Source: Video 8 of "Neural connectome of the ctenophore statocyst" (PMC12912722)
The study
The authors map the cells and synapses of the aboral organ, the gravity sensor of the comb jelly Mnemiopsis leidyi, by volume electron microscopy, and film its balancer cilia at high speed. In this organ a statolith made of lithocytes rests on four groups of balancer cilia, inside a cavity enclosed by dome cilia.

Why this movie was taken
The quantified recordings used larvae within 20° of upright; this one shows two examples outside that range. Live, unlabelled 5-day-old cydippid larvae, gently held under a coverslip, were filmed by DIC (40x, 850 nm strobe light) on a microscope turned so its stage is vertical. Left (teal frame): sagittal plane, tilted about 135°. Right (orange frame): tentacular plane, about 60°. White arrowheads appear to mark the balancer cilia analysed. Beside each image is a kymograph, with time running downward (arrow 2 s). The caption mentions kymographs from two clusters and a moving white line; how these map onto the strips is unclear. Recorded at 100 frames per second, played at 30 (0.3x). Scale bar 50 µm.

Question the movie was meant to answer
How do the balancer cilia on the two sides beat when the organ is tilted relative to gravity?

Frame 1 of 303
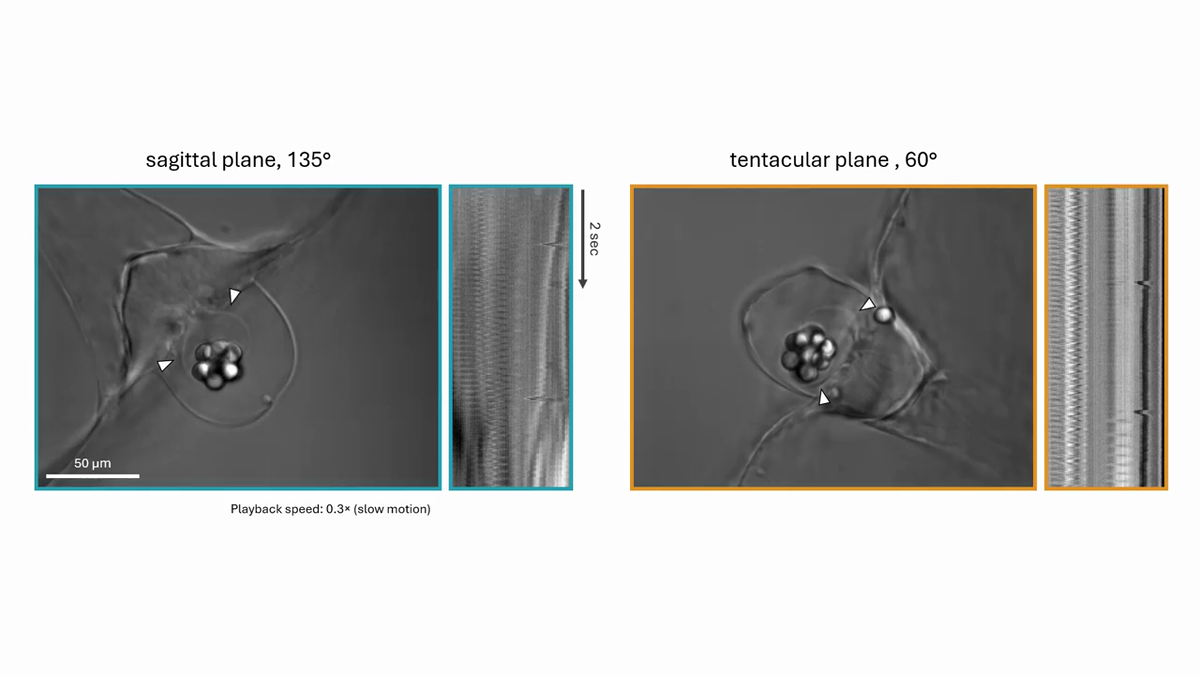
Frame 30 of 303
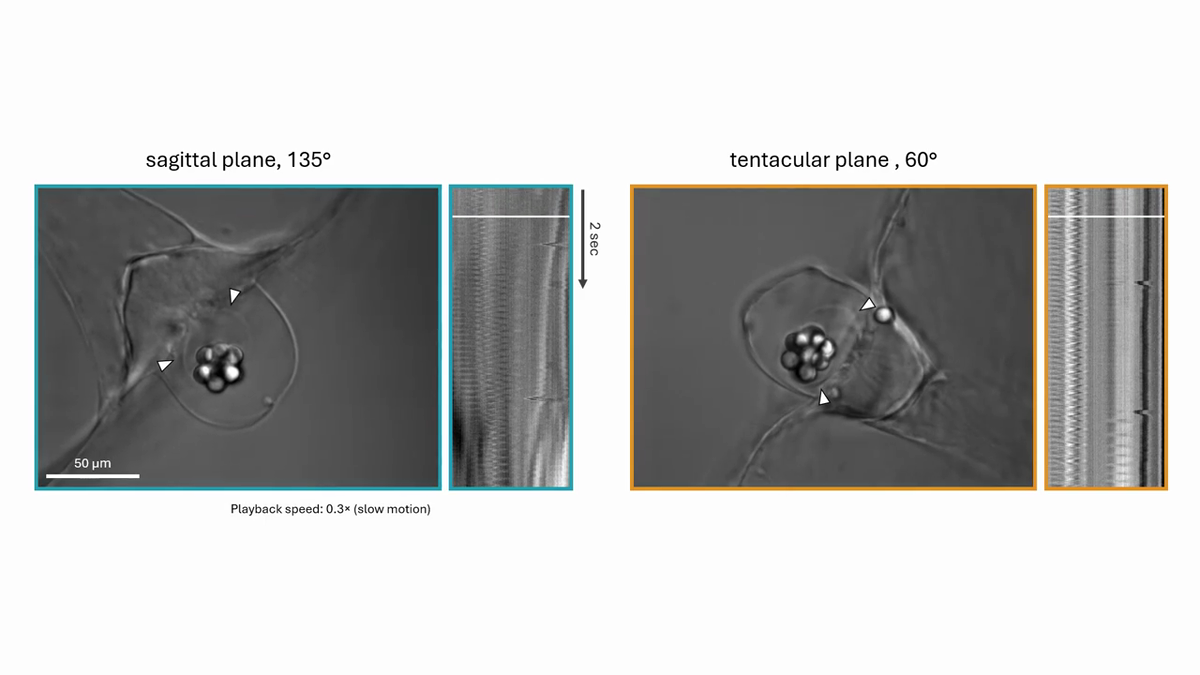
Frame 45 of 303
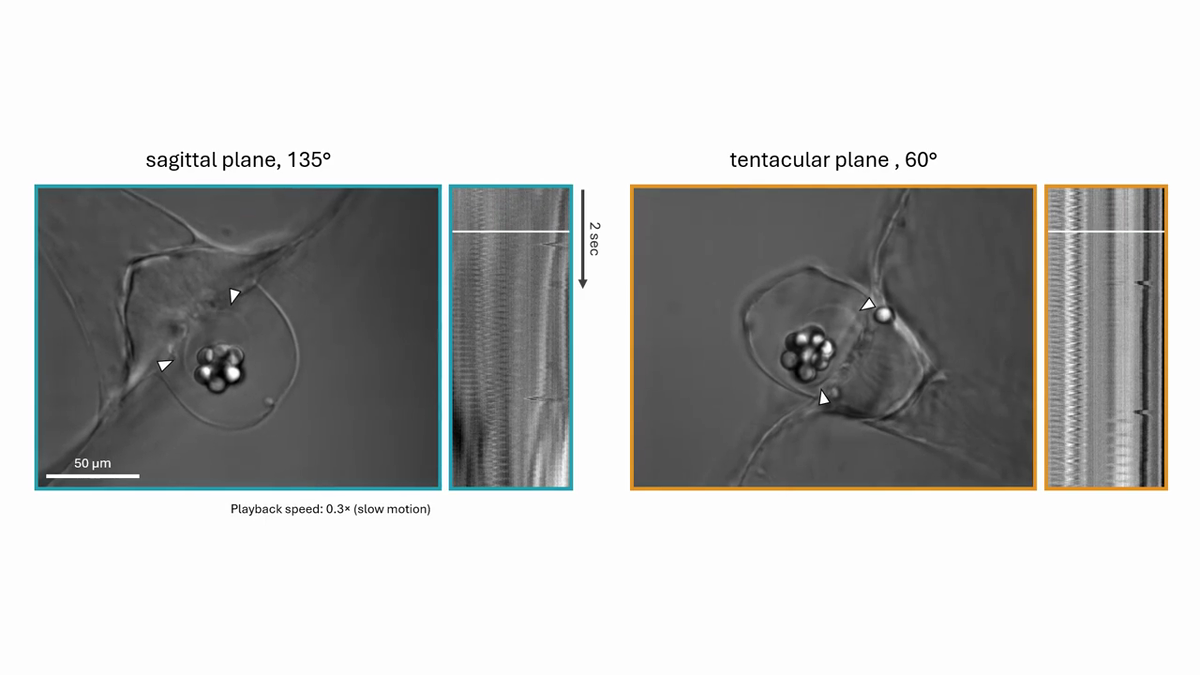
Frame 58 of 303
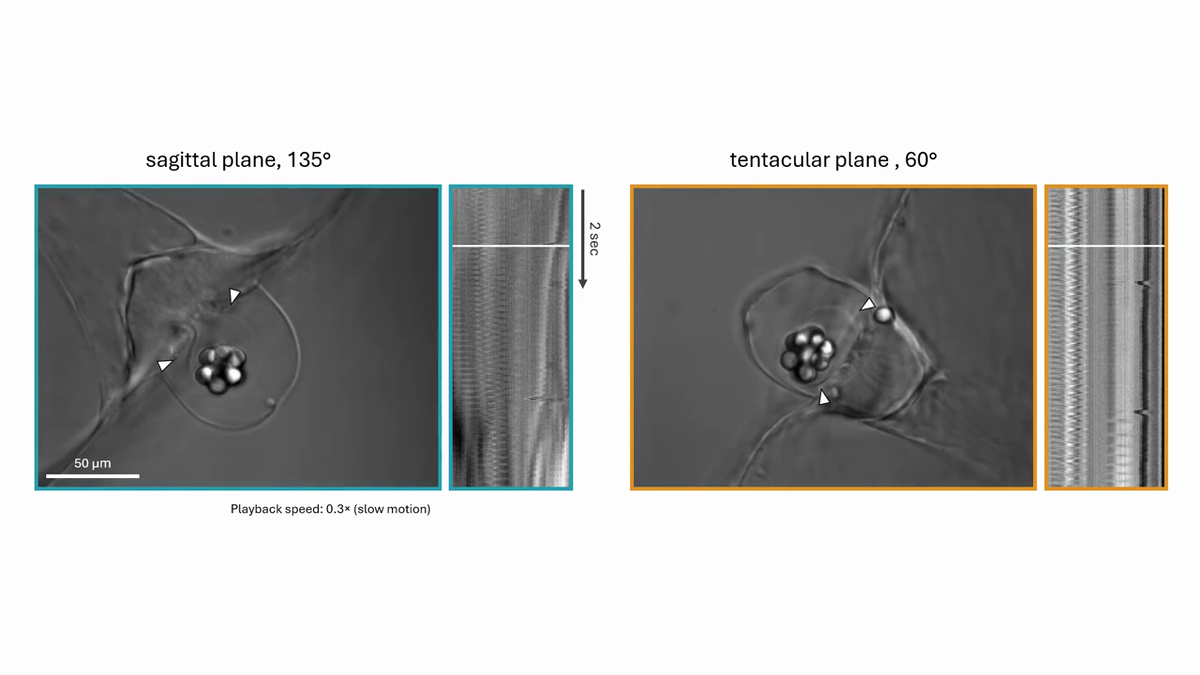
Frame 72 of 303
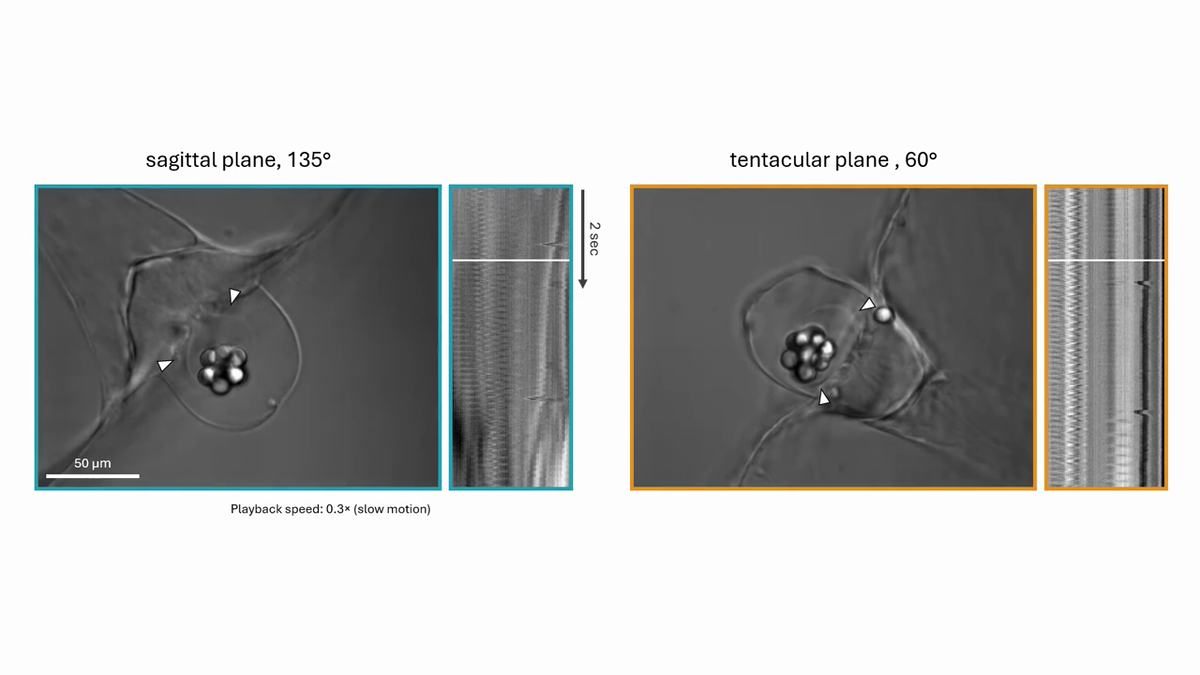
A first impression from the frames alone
The same side is active although the axial load on the balancers should be reversed between the two tilts. Seen: in both larvae the upper group beats throughout and the lower one is nearly silent. Inference from geometry: at 60° the statolith still presses partly toward the floor, while at 135° it should partly pull away from it. The sideways component points toward the lower side in both. If activity followed compression or tension along the cilia, the pattern could have differed; its similarity fits a sensor that reads sideways bending. It would also fit both animals being in the same geotactic state, since in ctenophores the sign of the balancer response can reverse. There are only two animals, in two different anatomical planes, with no upright baseline.

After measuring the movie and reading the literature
Upper gravity-sensor cilia beat at both tilts
In 2 of 2 tilted comb-jelly larvae, one tipped past horizontal and one not, cilia on the upper side of the gravity organ beat steadily while the lower ones mostly rest, but in one larva part of the lower side restarts, and two 6-second clips cannot show which force on the cilia is responsible.

First, what could not be tested. Separating sideways from lengthwise load needs one larva turned through several angles in one plane, with the sides swapped and its geotactic state known. This footage has one larva per tilt, in different planes, for about 6 s each.

The ctenophore statolith sits on four bundles of balancer cilia. The first reader saw the upper bundles active and the lower ones nearly silent in both tilted larvae. The upper side beats throughout in 2 of 2. In the 135 degree larva the upper arc makes 53 strokes, about 9 Hz, while the lower arc makes two. In the 60 degree larva the upper side carries two rhythms in different places, about 7 and 9.4 Hz, plausibly the two bundles of that side. Its marked lower arc also strokes only twice, but after the second stroke another lower structure beats at about 5 Hz to the end. The whole lower side is therefore nearly silent in only 1 of 2 larvae.

The geometry is as stated: measured tilts are 137 and 60 degrees, so by inference the lengthwise component of gravity reverses and the sideways one does not. The statolith lies 11.0 and 13.6 um toward the lower side, and I found no lift from the floor at 135 degrees. Three near-upright movies have centred statoliths, but the fourth, video 6, is displaced by 10.9 um at a floor tilt of about 9 degrees. Displacement is thus not specific to large tilt. A cruder motion-energy measure also gave weak contrast in the tilted larvae and a threefold side difference in upright video 5.

Gravity is still the likeliest cause of the asymmetry. The authors chose both clips as tilt examples, and upright tentacular pairs mostly stop and start together. Spontaneous one-sided rest is a serious rival for the 135 degree clip, because upright sagittal larvae show one side slowed for many seconds while the other beats. Two animals would share a side by chance half the time. Simple blocking by the statolith is unlikely, because lower cilia still make full strokes.

The source paper reports strong asymmetry in both clips, consistent with Tamm 1980, and cites direction of deflection and geotactic state as controls. Its plotted data, Fig 4 and supplement 1, are from near-upright larvae. What is left is the named side, the counts and the load comparison, all from two animals. The older primary papers were not available and may already contain it. I score it low: a consistent instance of known behaviour, with the proposed mechanism untested.

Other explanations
1) Spontaneous one-sided rest, independent of tilt. For: Fig 4 supplement 1B,C, upright sagittal larvae with one side at about 1-4 Hz and the other at about 6-12 Hz for many seconds (read by eye). Against: upright tentacular pairs in D-F stop almost together, though the paper reports arrest offsets up to 2.16 s in that plane. About 25% that it explains at least one clip.
2) Axial load matters: each curved cilium feels a mix of bend and pull, so the whole-organ axial sign need not be the sign on each cilium. Not excluded; about 30%.
3) The statolith blocks the lower cilia. For: it is shifted to that side in both. Against: the lower arcs make full isolated strokes and part of the lower side beats at about 5 Hz. About 10% as sole cause.
4) Focus or visibility. Against: lower arcs are visible and their single strokes are large. Under 5%.
5) Screen-down is not gravity. Against: measured tilts match the labels and the statolith is shifted down-slope in both. Under 5%.
6) Fixed anatomical side difference or pressure from the coverslip. Cannot be excluded without rotating the same animal; the off-centre statolith in near-upright video 6 shows that displacement alone does not prove tilt. About 15%.

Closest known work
Nearest opened: PMC12912722, the source paper. Same: asymmetric beating in these two clips, attributed to gravity, with deflection direction and geotactic state cited as controls. Left as new: the named active side, stroke counts and rates, the late restart on the lower side at 60 deg, and the contrast between lateral and axial load. PMC10954788 (opened, passages only): review; balancers as mechanoreceptors contributing to directionality of geotaxis; no tilt recordings in the passages read. PMC10697607 (opened, passages only): turning in a lobate ctenophore and quadrant control of comb rows; no balancer recordings in the passages read. PMC10272528 (not opened, abstract opening only): cilia pharmacology. Tamm 1980, 1982, 2015, Horridge 1965 and Lowe 1997 did not appear in the searches and were not read; they may already contain this result.

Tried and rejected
Raw standard-deviation maps were dominated by drift of the 135 deg larva; replaced by registration and filtering. Frame-difference energy in boxes gave only a 1.2-2 fold upper/lower ratio, weaker than the stroke counts; probably because statolith shaking leaks in (inference). The same metric gave about a threefold left/right difference in near-upright video 5, so it does not separate tilted from upright and I do not rely on it. Automatic stroke counts in videos 4-7 use relative thresholds and give strokes during visibly arrested periods in some traces, so they are not used as control rates. My first report said upright statoliths are nearly centred; that omitted video 6, whose segmentation had failed, and a check contradicts it there. Scale-bar detection failed; a check gives 175-176 px per 50 um in all four movies. Clock-line fits for videos 4-7 failed. A check ran out of memory and a check stopped on an error.

